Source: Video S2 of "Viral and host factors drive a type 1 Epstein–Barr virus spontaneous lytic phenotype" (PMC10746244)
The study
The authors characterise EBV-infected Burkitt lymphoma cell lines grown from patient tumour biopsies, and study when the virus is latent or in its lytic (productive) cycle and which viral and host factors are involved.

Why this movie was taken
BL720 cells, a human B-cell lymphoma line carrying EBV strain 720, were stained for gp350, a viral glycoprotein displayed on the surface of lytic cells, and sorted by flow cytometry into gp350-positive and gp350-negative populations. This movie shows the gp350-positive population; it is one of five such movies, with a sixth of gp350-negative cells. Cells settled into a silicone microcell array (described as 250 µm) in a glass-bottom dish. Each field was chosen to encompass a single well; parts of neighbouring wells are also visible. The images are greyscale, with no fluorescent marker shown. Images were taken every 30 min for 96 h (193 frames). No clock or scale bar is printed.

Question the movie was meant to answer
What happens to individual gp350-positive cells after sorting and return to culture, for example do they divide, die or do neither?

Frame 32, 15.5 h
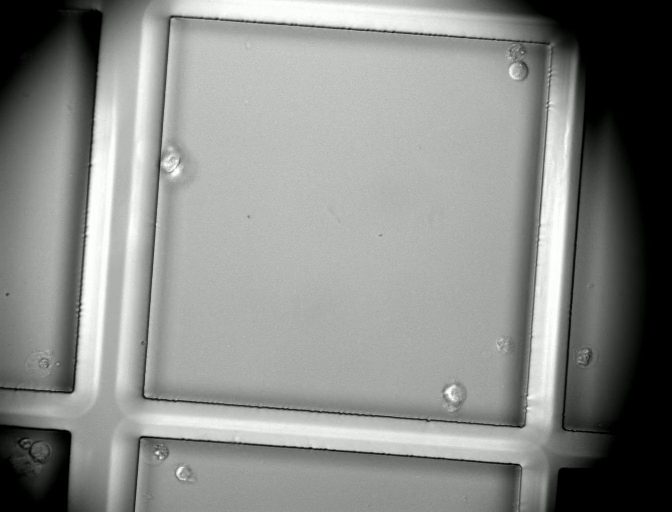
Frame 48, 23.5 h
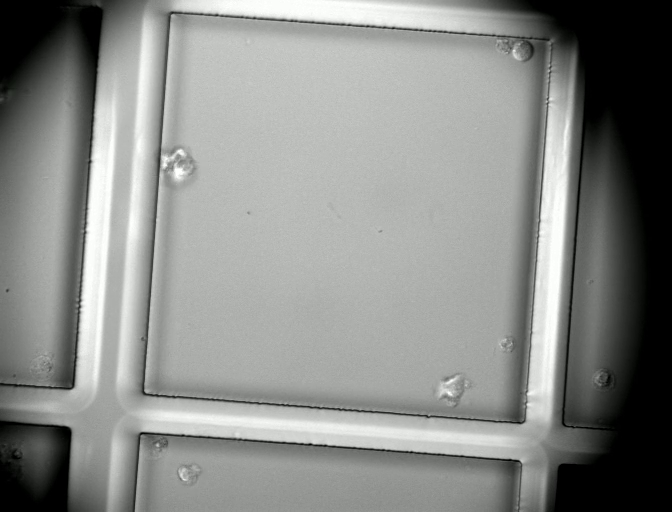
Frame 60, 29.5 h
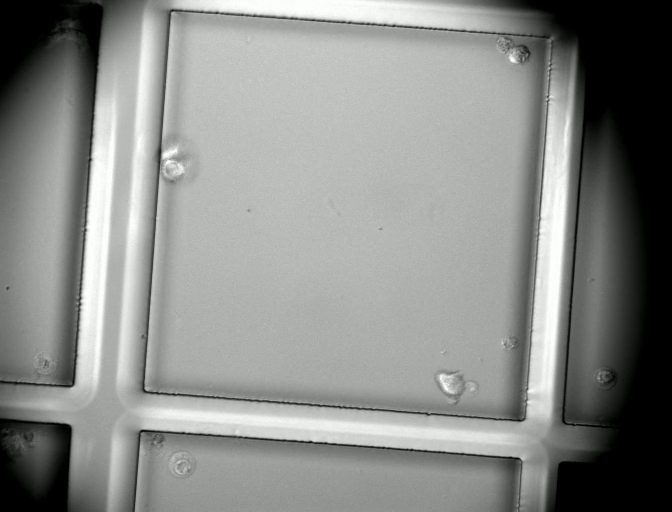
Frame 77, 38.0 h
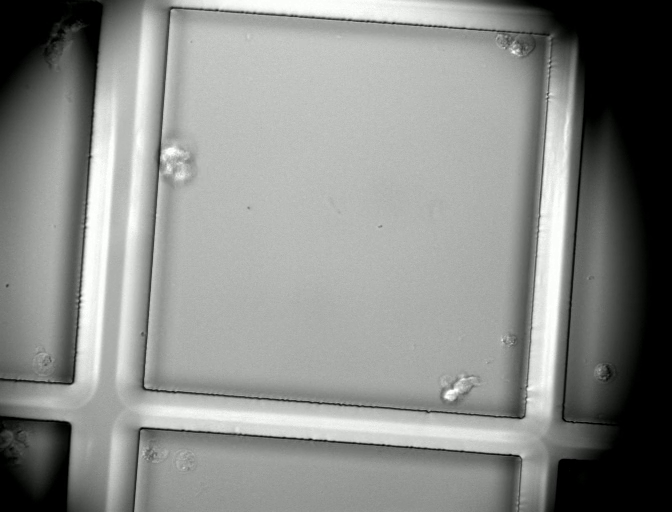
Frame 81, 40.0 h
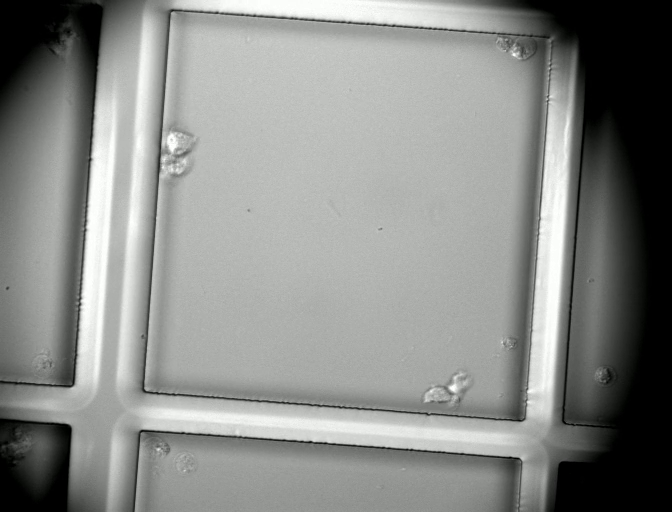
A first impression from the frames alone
Observed encounters are retained: live cells sweep up dead remnants. Seen: the compact crawler acquires both corner remnants by 12 h; its daughters collect the right-wall remnant near 46 h and join the upper-corner remnants by 56 h; the granular cell joins the ragged left-wall cell at 8 h. The lower-right region is finally empty of bodies, and no lasting release is noted. Inference: stickiness could come from exposed phosphatidylserine, DNA or LFA-1/ICAM-1. A more specific possibility is gp350 on dead or lytic cells binding its known receptor CD21 on live B cells, which would bring virus-rich debris to recipients. CD21 on BL720 is unknown here.

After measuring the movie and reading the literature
Moving lymphoma cells pick up dead cell remnants
Crawling lymphoma cells that bump into dead-looking neighbours often stick to them and can move them, but they let go in some cases, and it also happens in the one film of cells sorted as lacking the viral surface protein.

The mechanism cannot be tested here: no blocking, viability label or bead control exists in these movies, and the one available comparison, the gp350-negative sort, went against a gp350 requirement.

What is seen: in six videos, 12 dead-looking bodies were touched by live BL720 cells. Eight left their place with live cells; three were seen free again after contact. These are eye counts from displayed frames, with some identities inferred.

In S2 two bodies lie free in the lower-right corner until 11.5 h; at 12.0 h the crawler touches both, and attached material stays through its division. A third sits at the right wall for 74 measured frames with SD under 2 pixels. The daughter pair arrives at 46.0 h and by frame 106 the spot is empty. The pair carries a small body up the wall and parks beside two dead cells at 54.5-56 h.

Several results go against the first reading. The 8 h event is an intact rounded cell joining another. The upper-corner bodies are joined, not carried. A dark body leaves the left cluster and is separate from about 92 to 95 h before touching again. In S4 a body is touched and freed repeatedly before it is moved. My measure of the lower-right corner did not distinguish body from background, so its emptiness is by eye.

Joining or pickup recurs in S1, S4, S5 and S6; S3 has no clear encounter. In S6 both touched bodies move with a crawler: one is first touched and left, and after a three-way meeting one is dropped, its identity uncertain. That is one field, and the negative population later regains roughly 10% gp350, so a contribution of gp350 is not excluded.

The gp350-CD21 idea has another difficulty. Sorted cells were stained with 72A1, reported to block EBV attachment to CD21. Existing gp350 should be partly masked (inference), though new gp350 would not be.

The source paper scores these movies only for division or death; Fig 4, the legends and the passages read do not mention debris contacts. The nearest opened paper describes clumping of EBV-transformed B cells. What is left as new is a small description: Burkitt cells moving dead-looking bodies. The simplest account is reversible, non-specific stickiness in a confined well (inference, about 70%). Phosphatidylserine, DNA and integrins cannot be separated, and no uptake or virus transfer is shown. The observation holds in outline; "all retained" is false, and the viral mechanism is unsupported.

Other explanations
Probabilities overlap because mechanisms can combine.
1. gp350-CD21 bridge. For: known receptor pair; negative cells regain some gp350. Against: gp350-sorted cells were stained with 72A1, reported to block EBV attachment to CD21, so gp350 on show at sorting should be partly masked (inference; occupancy unknown, new gp350 is unmasked); 2 of 2 touched bodies moved in the gp350-negative movie; CD21 gave no passage in the source text search. About 10%.
2. Phosphatidylserine or DNA on dead bodies. For: partners look dead. Against: live cells also cluster; nothing labelled. About 30% as a contributor.
3. LFA-1/ICAM-1-type adhesion. For: clustering in all movies. Against: untested; spent bodies may lack active integrin. About 35% as a contributor.
4. Cross-linking by bivalent 72A1. Against: S6 shows it is not required. About 5%.
5. Drift and confinement without adhesion. For: one S2 corner body drifts; 3 of 12 come free. Against: the S2 wall body was still for 74 frames and vanished only after contact. About 10% as the whole account.
6. Engulfment. Bodies stay outside where resolvable; inside clusters it cannot be excluded. About 5%.

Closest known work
Nearest opened: PMC5705804 (passages read): EBV-transformed B cells show robust homotypic aggregation; the proteins are not fully understood and CD226 is not important for it. Same: EBV-positive B cells stick together. Left as new: Burkitt cells moving dead-looking bodies, with material attached through one division; a small descriptive addition.
PMC5923367 (passages read): 72a1 neutralises EBV by blocking attachment to CD21. Bears only on mechanism.
Abstract openings only: PMC3088705 (B-cell-mediated transfer infection of epithelium), PMC3189918 (gp350 exosomes target CD21), PMC4386919 (B1 B-cell phagocytosis).
Four searches of open titles and abstracts found no report of Burkitt cells dragging dead neighbours; absence there is weak evidence.

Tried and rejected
First segmentation picked up walls and floor marks and was dropped. The second merges blobs near the lower wall, so only clean positions are quoted. The corner-emptiness measure did not separate body from background and is not used as support. The blob list lost the pair in the top corner; that arrival is by eye. The 8-of-12 and 3-of-12 counts are by eye from displayed frames, not exhaustive tracking, with no blind scoring, so they are not a retention rate.
Corrected from the first version: the S4 body is not free continuously in frames 71-84; contact is intermittent (apart in 71, 74, 82; touching or close in 72, 76, 78).

